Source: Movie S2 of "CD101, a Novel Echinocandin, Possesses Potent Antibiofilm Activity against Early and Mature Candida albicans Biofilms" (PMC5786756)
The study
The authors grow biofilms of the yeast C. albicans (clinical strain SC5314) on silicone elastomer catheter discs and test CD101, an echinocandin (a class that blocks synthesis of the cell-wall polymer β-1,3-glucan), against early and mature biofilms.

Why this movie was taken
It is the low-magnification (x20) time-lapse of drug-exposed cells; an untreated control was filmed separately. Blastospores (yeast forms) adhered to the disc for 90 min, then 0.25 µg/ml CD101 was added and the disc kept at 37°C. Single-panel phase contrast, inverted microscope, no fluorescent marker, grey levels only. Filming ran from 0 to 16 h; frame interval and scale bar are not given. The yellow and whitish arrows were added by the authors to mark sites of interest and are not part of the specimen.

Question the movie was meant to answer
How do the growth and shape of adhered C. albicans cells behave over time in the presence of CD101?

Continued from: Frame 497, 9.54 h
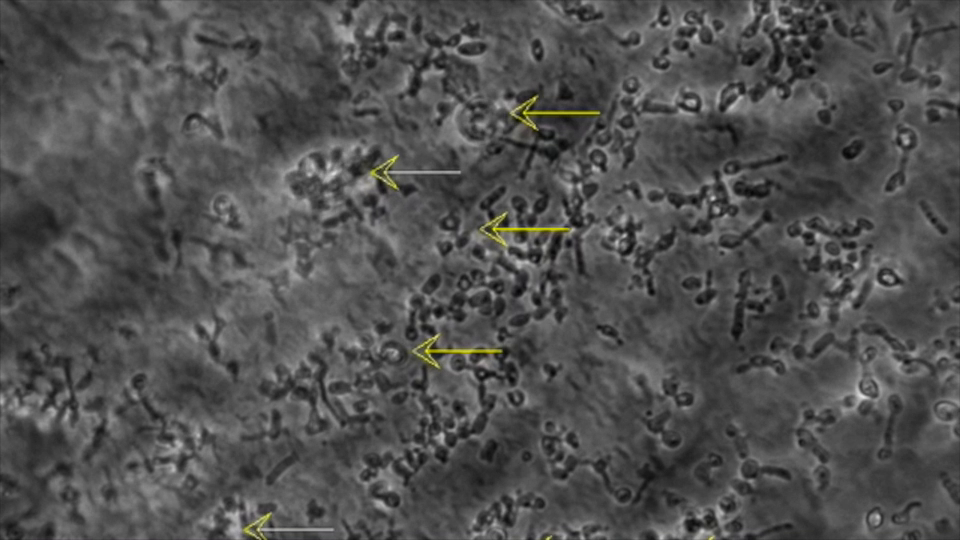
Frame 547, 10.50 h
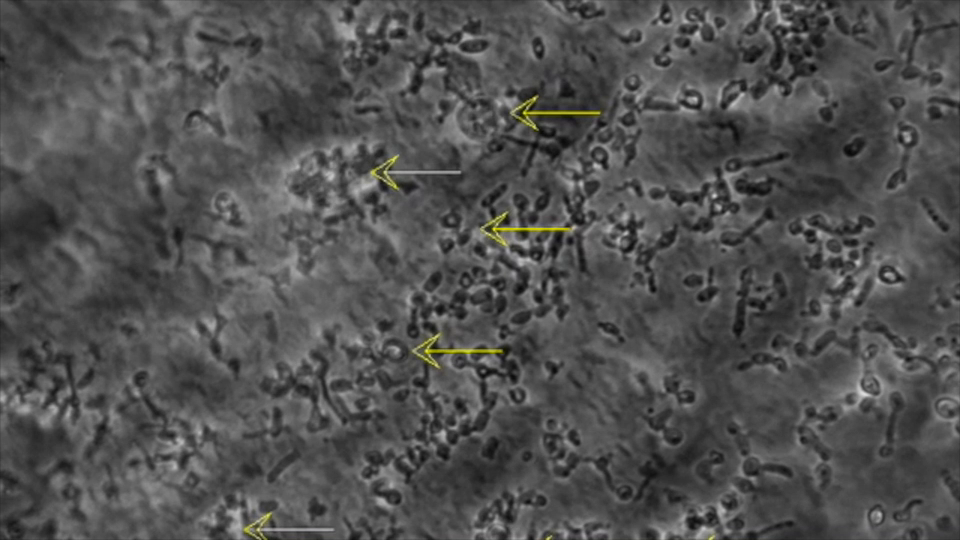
The *Candida* population remains arrested for another hour, and visible change is again confined to sites already damaged. In the cluster at the upper whitish arrow, granular, streaky material stays where it spread, over and beyond the original cells, and doesn't retract. The bright streak between cells lasts until about 10.2 h, then dims and shrinks to a small spot by 10.50 h. Debris or collapsed cells settling against one another could do this, and a slight focus change contributes.

The big body at the top yellow arrow keeps its size, now about 2.5 h after its outline closed, although its inner shapes shift between pictures, so its contents are probably still fluid. The ringed cell at the lowest yellow arrow also persists. Neither visibly bursts or recovers.

Germ tubes and buds show no clear growth, and many compact cells stay phase-dark. Probably cells whose older walls suffice to hold turgor remain intact, while those that yielded earlier persist as swollen bodies or remnants.

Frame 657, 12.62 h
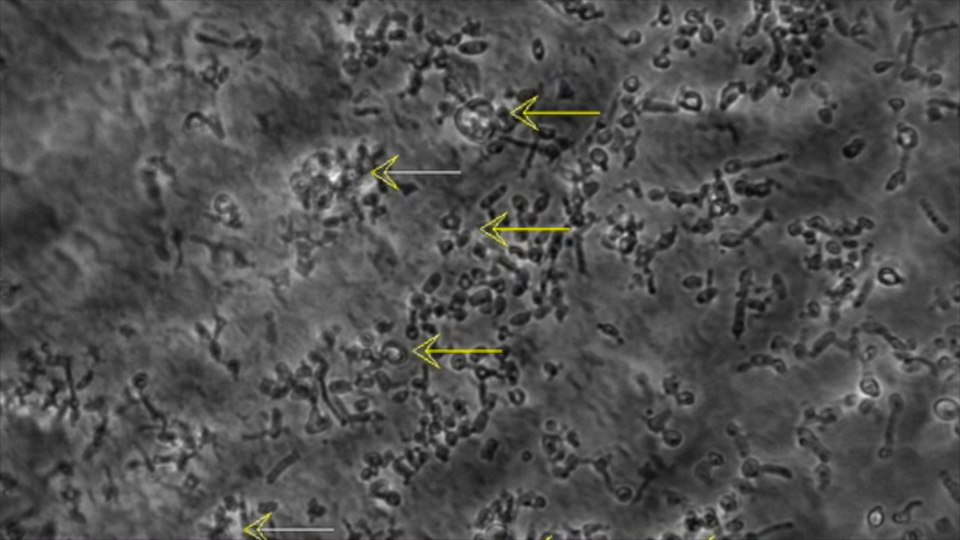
The large body at the top yellow arrow has entered a new state, while growth elsewhere in the *Candida* population remains blocked. It stays grainy and grey through 11.7 h. Then, in one step at 11.8 h, its interior becomes bright with rounded inclusions and its rim turns thick and dark, and it stays that way. Nearby yeasts scarcely change and focus is steady across that step, so the change is in the body itself. Its size hardly alters. The same sudden switch from a smooth or grey interior to bright lumps inside a dark rim marked the failing germ-tube ends earlier, so the membrane has probably failed here too, leaving condensed or separated contents, but without their recoil: this outline stays stretched.

At the upper whitish arrow the bright centre returns by 10.85 h, so its dimming was partly focus. The spread, grainy material around it remains, resolved as lumps when focus sharpens.

Germ tubes gain no clear length, although untreated tubes would have added two to four yeast lengths at the control's early pace. Many compact cells stay phase-dark, neither growing nor visibly lysed.

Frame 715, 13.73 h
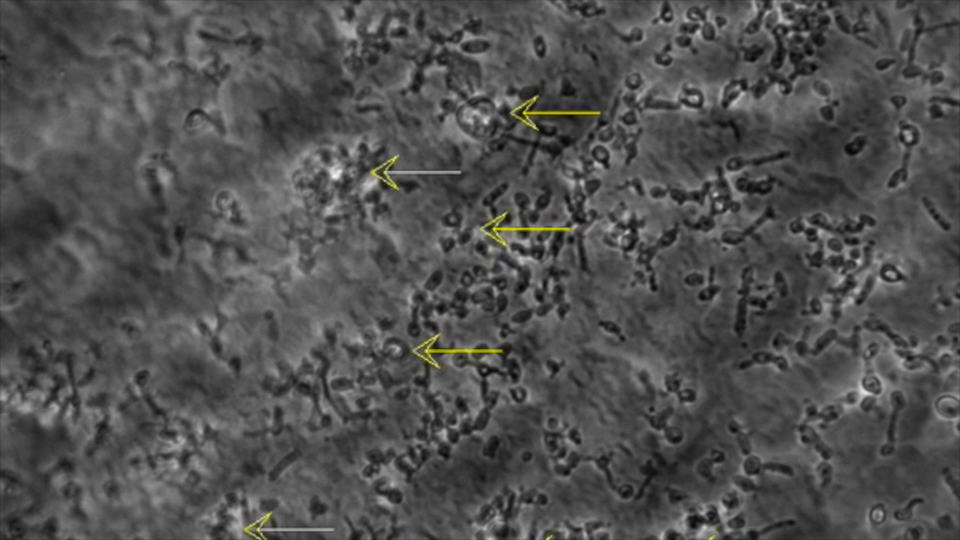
The *Candida* population shows no new growth, swelling or lysis over this hour. The large body at the top yellow arrow keeps its rim, size and bright, lumpy interior, now for nearly two hours. The reorganized contents haven't reverted, as expected of a failed cell or group whose wall still stands. The pale-ringed cell at the lowest yellow arrow also neither recovers nor collapses.

The cluster at the upper whitish arrow stays spread and granular, with only slow rearrangement of its bright spots, so whatever was released or broken up there remains trapped in place.

New pictures continue to arrive about every ten minutes, so the near-identity of the cells from one to the next is real stability. Germ tubes and buds gain no clear size, although untreated tubes would have added one to two yeast lengths at the control's early pace. Focus drifts steadily, blurring cells toward the left and dimming a few rings, which should not be read as leakage. Many compact cells remain phase-dark, their viability still unknown.

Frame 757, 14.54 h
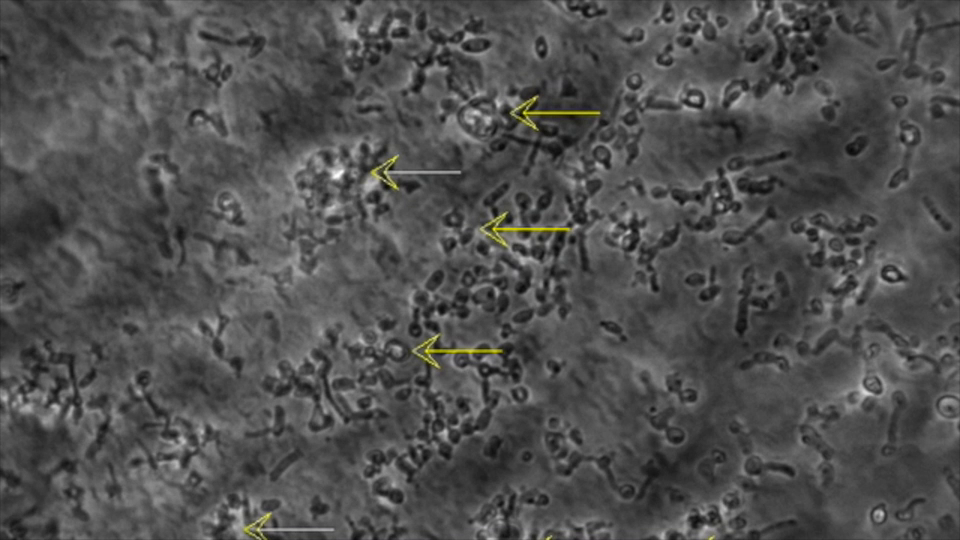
The *Candida* population stays arrested, with no convincing new swelling or lysis in these 49 minutes. On the left, cells that had blurred together regain crisp outlines in one step at 14.08 h. Their blurring was therefore focus, not loss of contents, and this side too carries only short filaments and compact yeasts, with no hyphal mesh. Germ tubes still gain no clear length, although untreated tubes would have added about one yeast length at the control's early pace.

The large body at the top yellow arrow keeps its bright, lumpy interior, now for more than 2.5 h. It neither empties nor collapses, so a wall or membrane probably still confines the remnants. The ringed cell at the lowest yellow arrow also persists. A small, faint ring beside it reappears with the focus change. It has shown at the same place whenever this plane was sharp since about 3 h, so it is a lasting body at a slightly different height, not a new balloon or bud.

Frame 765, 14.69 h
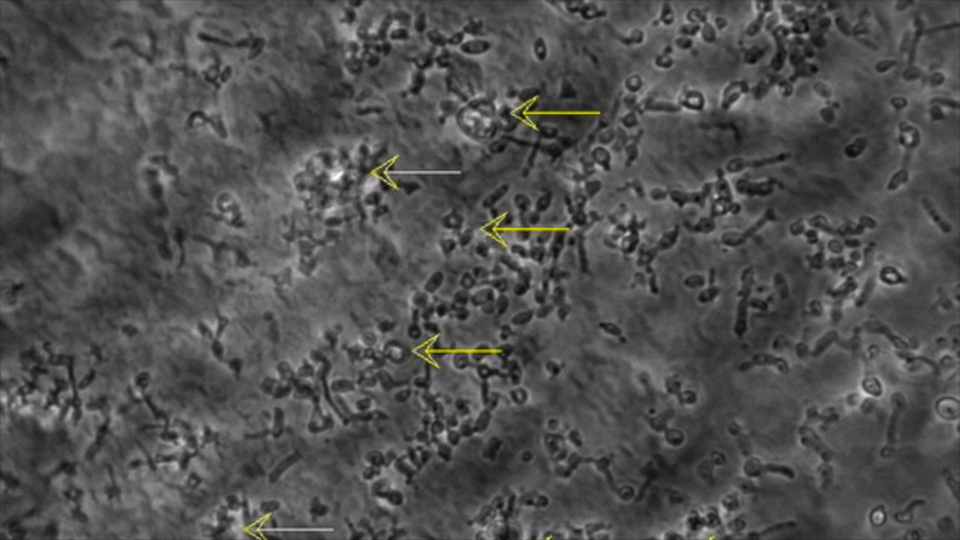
The *Candida* population doesn't visibly change over these nine minutes: no germ tube lengthens, no bud enlarges, and no further cell swells, pales or collapses. Only one new picture falls in this span, and an untreated tube would have added just a quarter of a yeast length at the control's early pace, so it adds little to the case for blocked growth.

The damaged sites are stable. The large body at the top yellow arrow keeps its rim and bright, lumpy contents, the ringed cell at the lowest yellow arrow keeps its pale interior, and the cluster at the upper whitish arrow keeps its bright centre within the spread, grainy material. Some wall or membrane probably still confines the altered contents of the first two. The small faint ring beside the ringed cell also remains, so it is probably a real cell or remnant, but its origin is still unknown. Compact phase-dark cells hold their shape, which shows retained structure rather than survival.

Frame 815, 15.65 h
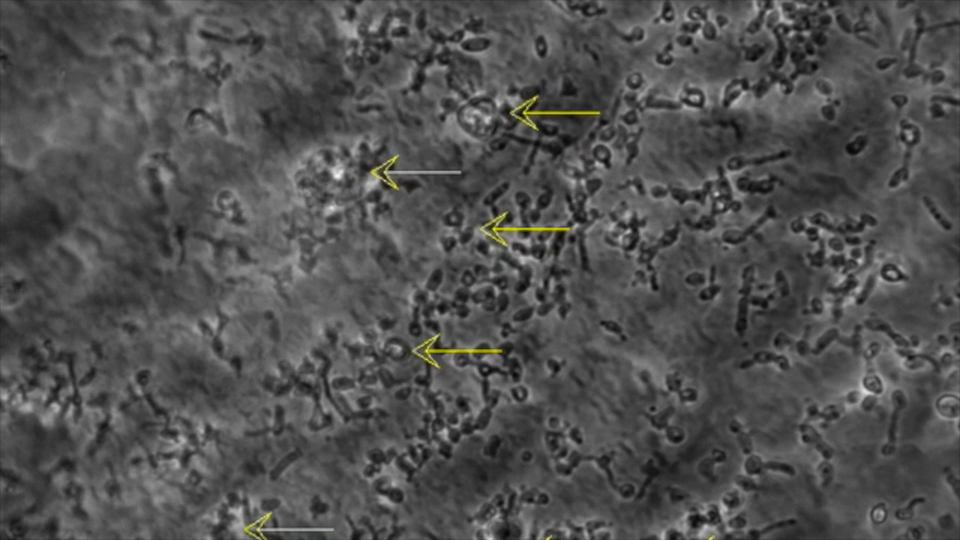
The *Candida* population ends this stretch as it began, arrested and with no convincing new swelling or collapse. Germ tubes and buds gain no clear size, although untreated tubes would have added one to two yeast lengths at the control's early pace, and still no mesh forms. A fresh picture arrives about every ten minutes and the cells barely differ between them, so this stability is genuine: whatever was going to fail visibly has mostly done so.

By 15.65 h, cells in the cluster at the upper whitish arrow blur into a greyer patch and rings elsewhere change contrast together, so focus explains this better than leakage. The faint ring beside the cell at the lowest yellow arrow fades for the same reason; its earlier returns at one spot still make it a real body slightly out of plane.

The large body at the top yellow arrow keeps its rim and lumpy contents. Nearly 16 h of exposure thus leaves a sparse layer of stalled filaments, some with burst or bulbous tips, scattered collapsed cells, and many phase-dark yeasts. This fits blocked glucan synthesis, with viability unresolved.

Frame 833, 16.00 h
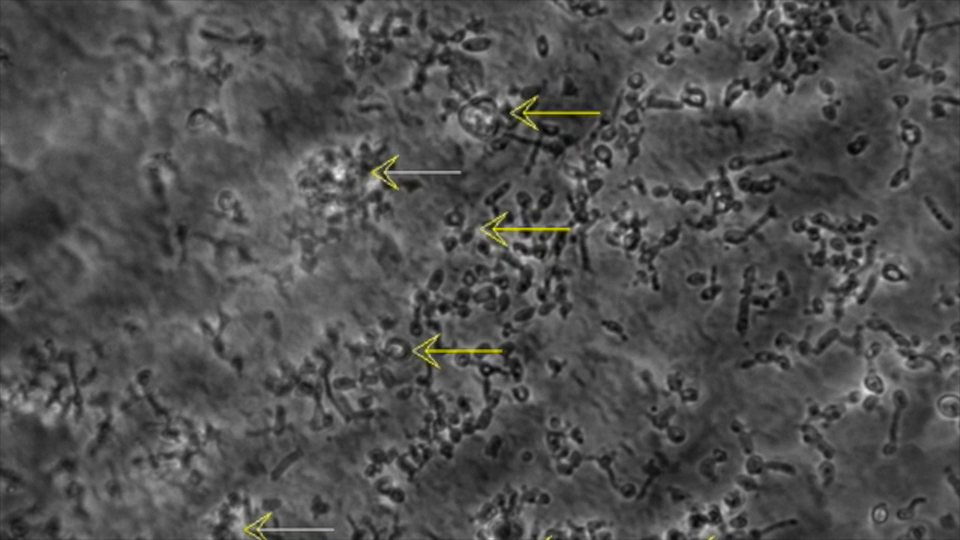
The *Candida* population ends the film arrested, with no visible growth, swelling or collapse in these last 21 minutes. An untreated tube would have added about half a yeast length at the control's early pace, yet the germ tubes gain none in either of the two new pictures. The large body at the top yellow arrow keeps its rim and lumpy contents, the cell at the lowest yellow arrow keeps its pale ring, and the cluster at the upper whitish arrow stays spread and granular, so failed cells leave lasting remnants.

Over the whole film, tubes never clearly lengthened. Some cells deflated from about 0.35 h, germ-tube tips ballooned from about 0.65 h, and single cells went on failing for nearly 12 h. That fits CD101 blocking new β-1,3-glucan: tips can't extend, so turgor swells them until the wall yields and the membrane leaks. No hyphal mesh formed, whereas the untreated control has one within about 3 h. Many compact cells remain phase-dark, and whether they are alive needs a viability stain or regrowth after washout.

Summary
*C. albicans* cells hold turgor inside a wall of β-1,3-glucan, chitin and mannoprotein, and extend it at buds and germ-tube tips. CD101 inhibits the glucan synthase. At 0 h the adhered population mixed compact yeasts with short germ tubes. The tubes gained no obvious length through 16 h and no hyphal mesh formed. Damage came cell by cell. Two filaments thinned abruptly at 0.35 h, and more cells shrank through 1.6 h. The tip of the far-right germ tube began to swell at 0.65 h, doubled its outline by about 3 h, and was a small ring by 3.9 h; other tips formed bulbs. At the upper whitish arrow, balloons appeared by 5.50 h and became a spreading, granular, streaky mass by about 9 h. A large body at the top yellow arrow rounded up by 7.2 h, widened until about 8.8 h, and switched to a bright, lumpy interior at 11.8 h. Probably, glucan-starved walls yielded and membranes then leaked. Many compact cells stayed phase-dark.

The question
With CD101, adhered cells don't build a biofilm: germ tubes and buds show no sustained growth, while scattered cells swell, deflate or break up. Comparing 0.00, 0.81 and 16.00 h shows the arrest; 0.50, 2.92, 3.96, 9.54 and 11.88 h show collapse, the ballooned and burst tip, granular breakdown and the reorganized body. In the separately filmed untreated control, tubes lengthen within about half an hour, at roughly one to two yeast lengths per hour, and form a mesh within about 3 h. A long lag is therefore an unlikely explanation, though the fields differ. Release of contents, which the authors report after 9 to 10 h, fits the granular mass but isn't resolved at this magnification. Phase-dark cells may be alive or dead.

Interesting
1. Germ-tube tips ballooned while their shafts stayed narrow, and in the far-right tube the mother collapsed at about 1.15 h while the tip kept swelling until about 3.5 h. A septum might isolate the compartments. I'm confident of the pattern, which the authors' higher-magnification film also shows, but unsure of the septum. Calcofluor white with propidium iodide would map septa and leakage.

2. The large body at the top yellow arrow reached more than twice a yeast's width and kept its outline for 4 h after its interior switched, whereas the far-right tip recoiled. In the higher-magnification film a single cell balloons to a similar relative size, which favours one cell, but several sharing an outline remain possible. Membrane and nuclear dyes in three dimensions would decide; sorbitol would test whether turgor drives the swelling.

3. Cells failed anywhere from 0.35 to nearly 12 h, or not visibly at all. With another echinocandin, caspofungin at 0.08 µg/ml, *C. albicans* hyphae kept growing and first lysed after 4 to 8.75 h (PMC12884456), so the early collapses here are striking, though drug, dose and setting differ. Active extension at the moment of exposure might make a cell vulnerable, and compensatory chitin might protect others; both are guesses. Following chitin and propidium iodide in single cells, then regrowth after washout, would test them.

